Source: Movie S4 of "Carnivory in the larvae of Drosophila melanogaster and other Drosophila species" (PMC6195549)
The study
The author keeps wild-type Drosophila melanogaster (a Beijing stock) and other Drosophila species on cornmeal, yeast or animal-derived foods, and records survival, egg laying, development and the feeding behaviour of larvae and adults.

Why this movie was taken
It belongs to the observations of how larvae behave towards dead adult flies in ordinary food cultures. It shows D. melanogaster larvae on cornmeal medium (cornmeal, sucrose, yeast and agar; the pale background) with the carcass of an adult of the same species (brown body). It is plain colour video from a compact camera mounted on a stereomicroscope eyepiece: one view, no fluorescent markers or stains. The movie opens with a text title card. No clock or scale bar is visible in the frames supplied, and the frame interval, playback speed and larval ages are not stated. Many frames are repeats. It is not stated whether this clip comes from the test in which frost-killed adults were added to fresh cultures of cornmeal-fed, mixed-age larvae.

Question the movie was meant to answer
How do larvae on a nutrient-rich medium behave around an adult carcass, and does the carcass change?

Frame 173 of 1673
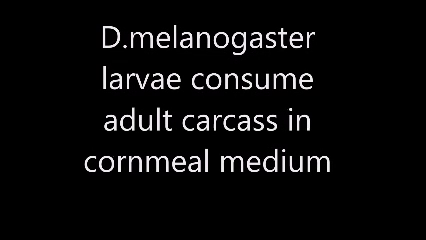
The system is a feeding community of Drosophila melanogaster larvae on cornmeal medium, together with a dead adult of their own species. A larva eats by repeatedly extending and retracting its cephalopharyngeal skeleton: the mouth hooks rake and shred the substrate, and pharyngeal muscles pump the loosened slurry into the gut. Taste and smell organs on the head guide where it digs, while segmental body-wall contractions move it forward. In other work, larvae also release digestive enzymes onto food and gather in groups, which helps soften it, and starved larvae can attack and eat conspecifics. The adult is sealed in tanned, chitinous cuticle, so its protein- and fat-rich tissues are probably reached most easily through soft intersegmental membranes, wounds or decaying regions.

Because this medium already supplies sugar, yeast and cornmeal, the test is whether larvae use a carcass even when other food is available. Convincing evidence would be mouthparts working on the body and tissue being lost; gathering alone could reflect shelter, moisture or grazing on microbes growing there.

No animal is visible yet. The title card states that larvae consume the carcass, but that is the author's claim, and the state of larvae and carcass remains unknown.

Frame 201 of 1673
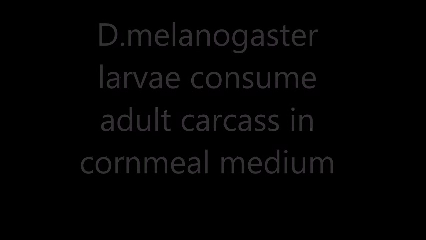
The larvae and the carcass have still not appeared: only the title fades over this interval, so nothing can yet be said about feeding, gathering or the condition of the dead fly. The absence of animals here is an editing transition and carries no information about larval behaviour.

When the culture does appear, its starting state will matter. Larvae already clustered at the body would mean that attraction, and possibly the opening of the cuticle, came before filming, so the clip could show continued use of the carcass but not how the larvae found it or first got in. An intact body with scattered larvae would allow both steps to be followed. Because larval ages and feeding history are not given, hunger could not be judged from behaviour at the carcass alone.

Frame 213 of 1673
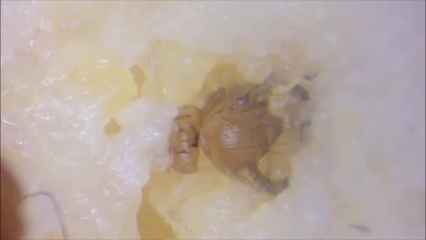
The carcass is already breaking down when the culture first appears, so whatever opened it happened before filming. The fly lies half sunk in the medium, with its head and the bristled back of its thorax recognisable, but behind the scutellum, where a plump abdomen should be, there are only dark fragments in wet, yellowish material. The abdomen has probably collapsed, been eaten or been buried. Its thin, flexible cuticle and soft contents would be expected to fail first, while the heavily tanned thorax keeps its shape.

No larva can be identified with confidence, although translucent, pale animals would be hard to tell from the glistening medium, and a smooth, pale lobe beside the scutellum could be one. The surrounding food is wet and uneven, with brownish pits, which fits burrowing and softening by larvae. Microbial decay, autolysis or earlier physical damage could equally have opened the body, so this starting state alone does not show consumption.

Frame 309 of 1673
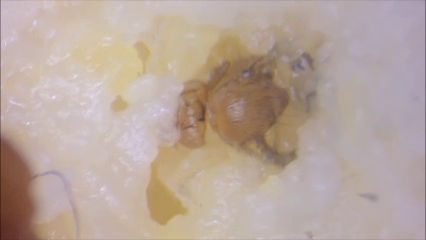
A larva is probably already working at the outer rim of the opened region, because one of the dark pieces I took for fragments moves with a beat. Once the drift of the whole view is discounted, the head, thorax, scutellum and the outermost scraps hold still, while this piece darkens, glints and draws back again and again, roughly every eight to nine frames. Settling fluid or a sliding dish would tip a loose scrap once or carry everything along; a repeated reach and return needs muscle. The piece is therefore probably the front of a larva, with a sclerotised cephalopharyngeal skeleton showing through or at the surface of the slurry.

The pale lobe between it and the scutellum also changes its surface creases, as soft larval tissue would when the head moves inside it. Separate mouth hooks cannot be resolved and no tissue is seen to leave the body, so this shows probable feeding movements at the opened end, not ingestion of the fly.

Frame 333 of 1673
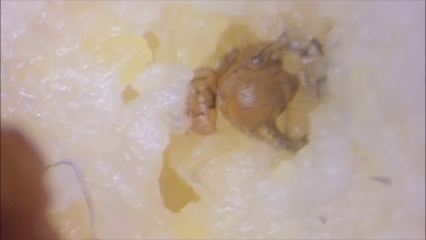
The probable larva keeps up its feeding rhythm at the rim of the opened carcass. The dark, glinting piece behind the scutellum extends and withdraws roughly every eight frames throughout this interval, whereas the head, thorax, leg-like remains and outermost scraps keep their arrangement, as expected if tanned cuticle still holds the front of the fly together. The carcass, medium pits and debris also shift together, most strongly at the end, so the dish or view moved; that shared shift does not explain a piece that moves relative to the thorax both before and during it.

At several moments the piece is drawn out into a thin part toward the fly and a darker, broader part behind, which fits mouth hooks and the pharyngeal part of a cephalopharyngeal skeleton better than a curl of abdominal cuticle. The outline of the larva is still lost in the glistening slurry. The thorax shows no clear loss, so the larva could be taking slurry or microbes rather than fly tissue.

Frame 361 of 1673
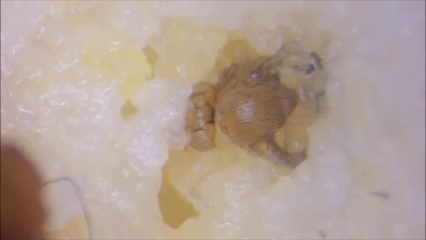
A larva is very probably feeding in the wet cavity beside the scutellum, and it now stretches its mouthparts toward the rear flank of the thorax. The dark structure there separates into two parts by about frame 349, a slender front piece reaching toward the fly and a broader dark piece behind, then shortens and reaches again about every eight frames. A rounded, translucent mass around it becomes easier to make out. This is how a cephalopharyngeal skeleton looks through a larva's transparent head: black and sclerotised, swung and extended by muscle as the mouth hooks rake.

The thorax and scutellum keep their shape and the motion is relative to them, so neither the shift of the whole view nor a change of focus accounts for it, and a scrap rolled by a buried animal would not return on a steady beat. Head, thorax and leg-like remains show no clear loss, so ingestion of carcass tissue, rather than the surrounding slurry, is not demonstrated.

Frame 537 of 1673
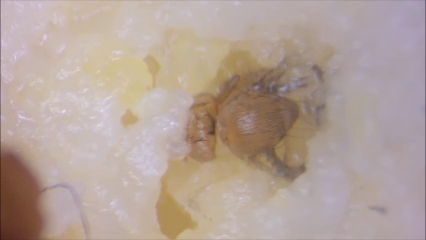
The larva has moved up to the rear flank of the thorax, where cuticle gives way to the softened part of the body, and rakes there steadily. Its dark cephalopharyngeal skeleton reaches the flank, swings steeply into a forked shape around frame 508 with the compact end toward the carcass, and later lies drawn out and glinting close against the thorax. The fork fits mouth hooks in front and paired pharyngeal arms behind, where the pumping muscles attach, and a translucent, rounded head surrounds it. Reaches recur about every eight frames on top of these slower swings, so this is rhythmic raking combined with changes of aim.

A second larva is probably under the carcass. At frame 397, and again around 469 to 472, a small dark, glinting structure surfaces in the gap between the thorax and the leg-like remnant, then sinks, while the first skeleton stays in view at the flank. A loose scrap pushed up from below could look similar.

Thorax, scutellum and outer scraps hold their arrangement. The tanned cuticle shows no clear loss, so the larvae could be swallowing loosened tissue, microbes or slurry.

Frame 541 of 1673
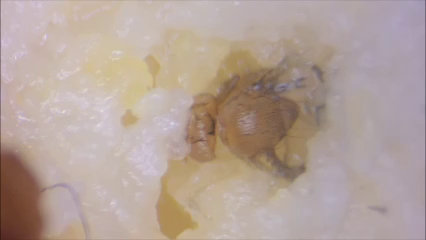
The larva still has its head against the rear flank of the thorax, and its feeding apparatus can now be read as a paired structure. The blurred, glinting streak resolves into two parallel dark rods with a pale gap between them, and behind these lies a short fork opening away from the carcass. This fits a cephalopharyngeal skeleton seen from above or below: left and right sclerotised parts in line, with the rear arms, where the pharyngeal muscles attach, spreading backward and the mouth hooks directed toward the fly. Such symmetry is hard to explain by a loose cuticle scrap, so the identification is stronger.

The apparatus shifts little, but so few frames cover only about half of one raking cycle, so this need not be a pause. The picture also sharpens across the whole thorax, which accounts for part of the new detail. No tissue loss is visible, so what the larva is swallowing remains unknown.

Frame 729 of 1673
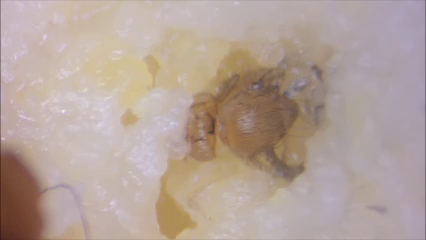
The larva keeps its head at one site and rakes the rear flank of the thorax almost without pause. Its cephalopharyngeal skeleton reaches into the dark, ragged material there and draws back roughly every eight to nine frames, so some twenty reaches fit into this interval. On top of that beat the head swings toward the scutellum side around frames 577, 658 and 721 and in between returns to the flank. In other work separate motor neurons drive mouth hook movement, head tilting and pharyngeal pumping (PMC4529123), which fits a fast rake combined with slower changes of aim. The fly's thorax, leg and outer scraps stay still, so neither drift nor a tumbling fragment explains the motion. Because the frame interval is not stated, the beat cannot be turned into strokes per second.

Staying at this edge fits a larva using an existing opening into softer thoracic tissue, such as flight muscle, though microbe-rich slurry could hold it there too. Neither a detached piece nor clear cuticle loss is visible, so swallowing of carcass tissue remains probable but unshown.

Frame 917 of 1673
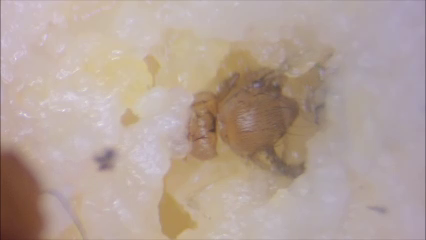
The larva ends its long bout at the thorax and pulls back to the outer rim of the opening, but it does not stop working. Its skeleton rakes the flank until about frame 823, then retreats across the pocket, and by 850 the translucent mass has gone and clear fluid fills the space. This supports reading that mass as the larva's head, so the pocket is largely space it occupied, not proof of eaten tissue. From then on a dark, sometimes glinting point reappears among the outer scraps about every nine frames, close to the earlier raking beat, so the larva is very probably still feeding there, mostly hidden.

A second larva surfaces in the medium in front of the fly's head at about frame 868. Its forked cephalopharyngeal skeleton is seen clearly, reaching, swinging and turning just below the surface up to 917. Because the rim keeps pulsing at the same time, these are two animals. The ordinary medium is therefore used alongside the carcass. The head and thorax cuticle show no clear loss, so ingestion of fly tissue remains undemonstrated.

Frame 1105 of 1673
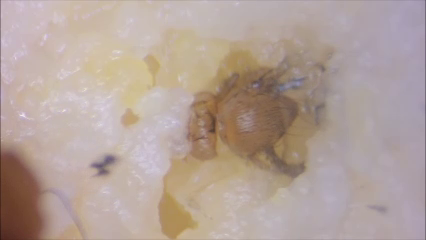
The carcass larva works its way from the rim back to the rear flank of the thorax, while a second larva comes and goes in the ordinary medium. At the rim the reaches continue and by about frame 949 enough of the skeleton is exposed to recognise it. It stays near the outer scraps for some hundred frames, swinging and extending, then advances from about 1060 until its paired, glinting rods reach the flank by about 1078, where it rakes about every eight frames. Glistening, translucent tissue, probably the head, fills the pocket again. Return to this spot suggests that softened tissue or microbes there attract feeding, or simply that the pocket is an easy tunnel; the continuous activity at the rim makes it likely to be the same animal.

The second larva sinks from view by about 952, shows as a faint, rounded shape from 1075 and has its forked skeleton at the surface again by 1096, so it dives and resurfaces near the same place. The carcass is used alongside available food, but its cuticle shows no clear loss and swallowing of fly tissue remains unshown.

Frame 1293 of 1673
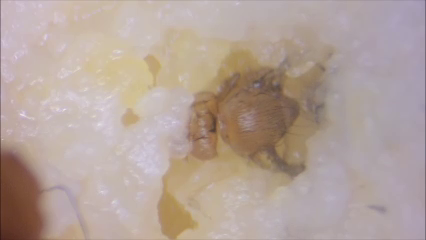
Both larvae leave view, so work at the thorax comes in bouts of unequal length. The larva in the medium sinks by about frame 1130. The one at the carcass rakes the flank about every eight frames until about 1180, pulls back across the pocket, and between 1198 and 1210 its skeleton turns away from the flank toward the scraps behind the scutellum and fades. The translucent head tissue leaves too and clear fluid fills the pocket. From about 1213 no raking beat can be found at the rim or the scutellum, so this is a real pause in view, unlike the first retreat.

An animal may be switching food, turning or moving deeper. A need for air is a weaker explanation for withdrawing the head, since larvae digging near the surface feed head-down with the posterior spiracles in air (PMC5584988). Late on, a faint dark patch begins to pulse in the medium beyond the leg-like remnant, perhaps another larva. The dark, ragged pieces at the flank are uncovered rather than clearly reduced, and the head and thorax cuticle remain intact.

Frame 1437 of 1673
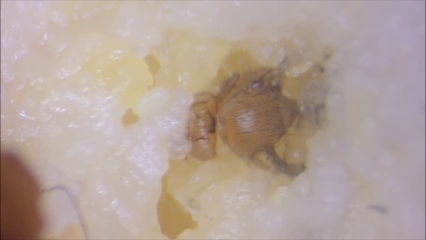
A larva is very probably feeding again, now behind the tip of the scutellum rather than at the flank. Until about frame 1357 the pocket stays fluid-filled and the scraps there barely move. From about 1360 a small dark point pushes past the tip of the scutellum and draws back about every nine frames, close to the beat at the flank, while the head and thorax hold still. Translucent material also swells at the outer side of the pocket by 1405 to 1437, as a larval body would, and the last reaches briefly veil the scutellar bristles. Slurry slumping would not recur on a beat.

No paired rods can be resolved, so the mouthparts are inferred from their rhythm. In the medium beyond the leg-like remnant, a blurred dark patch pulses on a similar beat until about 1366, most likely another larva feeding at the edge of view, so both foods are in use. The flank edge is undisturbed and the tanned cuticle shows no clear loss.

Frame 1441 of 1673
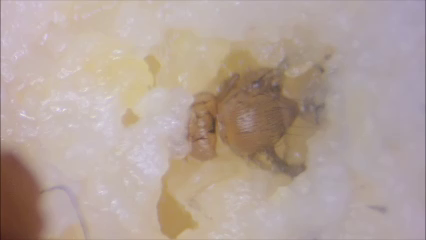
The larva behind the scutellum has probably just drawn its mouthparts back. The dark veil over the scutellar bristles is gone; two bristles now run cleanly across the fluid, and a gap reopens below the dark scraps, while the forked outer scrap hardly moves. Reaches at this place have been coming about every nine frames, so a withdrawal within four frames is what half a cycle should look like and does not mean that the animal has left.

The picture also sharpens over the whole thorax, so part of the cleaner edge around the bristles may be video resolution rather than movement. No paired mouthparts are visible in the gap or at the flank. Head, thorax and leg-like remains are unchanged, so tissue loss is not shown here.

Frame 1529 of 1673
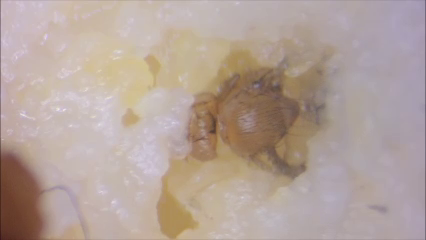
The larva behind the scutellum goes on feeding from under the slurry. The dark point pushes past the scutellum's tip and draws back about every nine to ten frames, most clearly around frames 1447, 1457, 1468 and 1477, while the head, thorax and leg-like remains stay fixed. Draining fluid should move scraps one way and then let them settle, so this repetition needs an animal. After about 1486 the reaches are fainter and lie farther from the tip, among the outer scraps, so the head has probably shifted outward or sunk a little.

The outer scrap fades beneath cloudy material by the end, as if covered by stirred slurry. Paired rods and a head outline still cannot be resolved, so the moving piece may be mouthparts or cuticle pushed by them. The earlier feeding site at the flank stays unoccupied, and the tanned cuticle shows no clear loss. Activity around the remains continues, but ingestion is not shown.

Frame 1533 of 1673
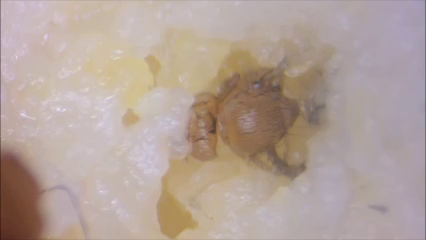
The larva behind the scutellum makes another reach. The dark structure there has a single stem at first, then by frame 1533 becomes a broader, darker patch on the side toward the scutellum, with a hint of two strands side by side, while the thorax, scutellar bristles, leg-like remains and its outer arm stay in place.

The patch arrives about nine frames after the previous darkening at the same spot, as a further stroke should, and a cephalopharyngeal skeleton turning or rising so that its left and right sides both show would give two strands. This favours mouthparts over jostled debris, although the strands are too blurred to confirm a pair, and the picture is also sharpening at this moment. No piece leaves the carcass and its tanned cuticle is unchanged, so ingestion is still not shown.

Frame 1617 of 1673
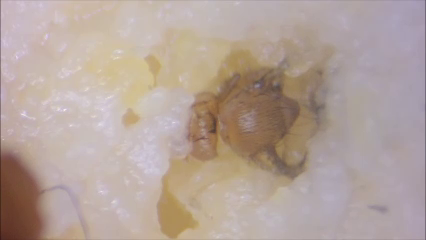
The larva pauses behind the scutellum and then starts to reach back toward the vacated pocket. The broad, dark patch breaks up after about frame 1543, and for the next fifty frames the scraps only settle into a thin, curved strand along the pocket's outer edge, with clear fluid and scutellar bristles exposed between and no raking beat to be found. At about frames 1606 and 1615 a compact dark structure pops up at the pocket's outer edge and is gone again within a few frames. Two such appearances nine frames apart match the earlier strokes and fit mouthparts better than flexible scraps.

The upturned tip of the leg-like remnant is also uncovered, probably as cloudy slurry is drawn off or settles. The still thorax argues against a moving dish. No paired rods or head outline can be resolved, the tanned cuticle shows no clear loss, and ingestion of fly tissue remains unshown.

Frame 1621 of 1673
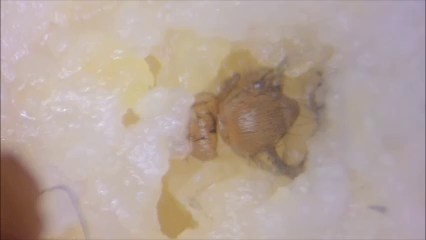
The larva gives no new stroke over these few frames, and the carcass stays as it was. The strand along the outer edge of the pocket now reads as a darker hook with a separate dark spot near its upper end, curving around a pale, rounded lump. However, the scutellar bristles and thoracic surface also sharpen, so the picture resolving better explains most of the difference.

The interval is shorter than half of the larva's earlier raking cycle, so the lack of a reach here does not mean that it has stopped. The hook has no paired rods and no translucent head around it; it may be a scrap of the fly, retracted mouthparts or both, and the pale lump may be medium or part of the larva. The flank site used in both earlier bouts stays empty and fluid-filled, its ragged edge not visibly reduced, so this interval adds no evidence that fly tissue is being swallowed.

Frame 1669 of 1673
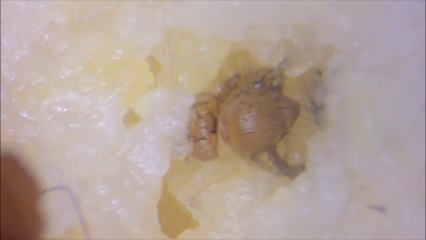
A larva is raking in the pocket again, this time stopping short of the flank. A dark, glinting structure reaches out from the outer scraps around frames 1630, 1639, 1646, 1655 and 1664 and is withdrawn between, about every eight frames. At its farthest, near 1654, a compact dark end points toward the fly with glinting material behind, as a cephalopharyngeal skeleton would. It comes from the same side as in the second bout at the flank and follows directly on the disturbance behind the scutellum, so the hidden animal has probably turned its head from there into the pocket.

Nothing projects at 1669, but that is no longer than the gaps between earlier strokes, so the larva may only be retracted when the movie ends. Part of the hook at the pocket's edge has gone with it and was probably mouthparts. The leg-like remnant's tip is covered again, probably by displaced slurry.

The movie therefore supports repeated, rhythmic larval raking at a carcass amid ordinary food. Its tanned cuticle shows no clear loss, and swallowing of fly tissue remains probable but not directly shown.

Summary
Drosophila larvae feed by extending and retracting a dark cephalopharyngeal skeleton, whose mouth hooks rake soft material that the pharynx then swallows. Here they exploit an adult carcass that is already opened. From frame 213 its abdomen is missing or buried behind a tanned, intact head and thorax.

A larva probably rakes at the rim of the opening from the first frames of the culture, on a beat of about eight frames, and reaches the thorax's rear flank from about 349. It works there until about 823, then pulls back to the rim and keeps raking, mostly hidden, before advancing again to the flank from about 1078 to 1180. After a pause it, or another larva, rakes behind the scutellum from about 1360 to 1540 and in the pocket from about 1606 to the end.

Other larvae are present. One feeds in the medium before the fly's head from 868 to about 950 and again from 1075 to about 1130. A probable one surfaces beside the leg-like remnant at 397 and 469–472, and a probable one pulses in the medium at the edge of view from 1276 to 1366. These need not all be different animals. Use of the carcass is therefore nearly continuous, shifting between sites where hard cuticle gives way.

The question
The movie answers this partly. Larvae on nutrient-rich medium do rake an adult carcass, rhythmically and for most of the clip: at the flank in frames 349–823 and 1078–1180, and at the rim, scutellum or pocket between and after. At least one larva feeds in the ordinary medium at the same time (868–950, 1075–1130), so both foods are used and preference cannot be judged.

The carcass changes little. Loose scraps and slurry are rearranged, but the head, thorax and ragged flank edge look essentially the same early and late. The abdomen was already lost or hidden by 213, from an unknown cause. No tissue is seen detached or swallowed, so the title card's claim of consumption is plausible but not demonstrated here. In other work, starved larvae kept on intact adult carcasses gained fly eye pigment in the gut (PMC4585850); a similar gut marker would settle it for well-fed larvae.

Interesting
1. The raking beat is steady, about eight frames per cycle at the flank and nine to ten behind the scutellum. I am confident of the rhythm, less so of the difference, which could reflect looser material, a different animal or coarse sampling; the frame interval is not stated. Timed, high-speed filming of marked larvae on stiff and soft substrates would test this.

2. Retreat from the flank does not always mean leaving: after 823 the larva very probably goes on raking at the rim, whereas after about 1213 there is a real pause. What ends a bout is unknown; satiation, local depletion or switching food could. Need for air is less likely if the tail is at the surface, as in digging larvae (PMC5584988). Side-view filming with spiracles visible, at varied hunger and oxygen, would help.

3. The tanned thorax persists while larvae work at its edge, so cuticle may limit access to flight muscle. This is a moderately supported guess. Comparing intact, pierced and newly emerged, untanned carcasses, with labelled muscle traced into larval guts, would test both access and ingestion.

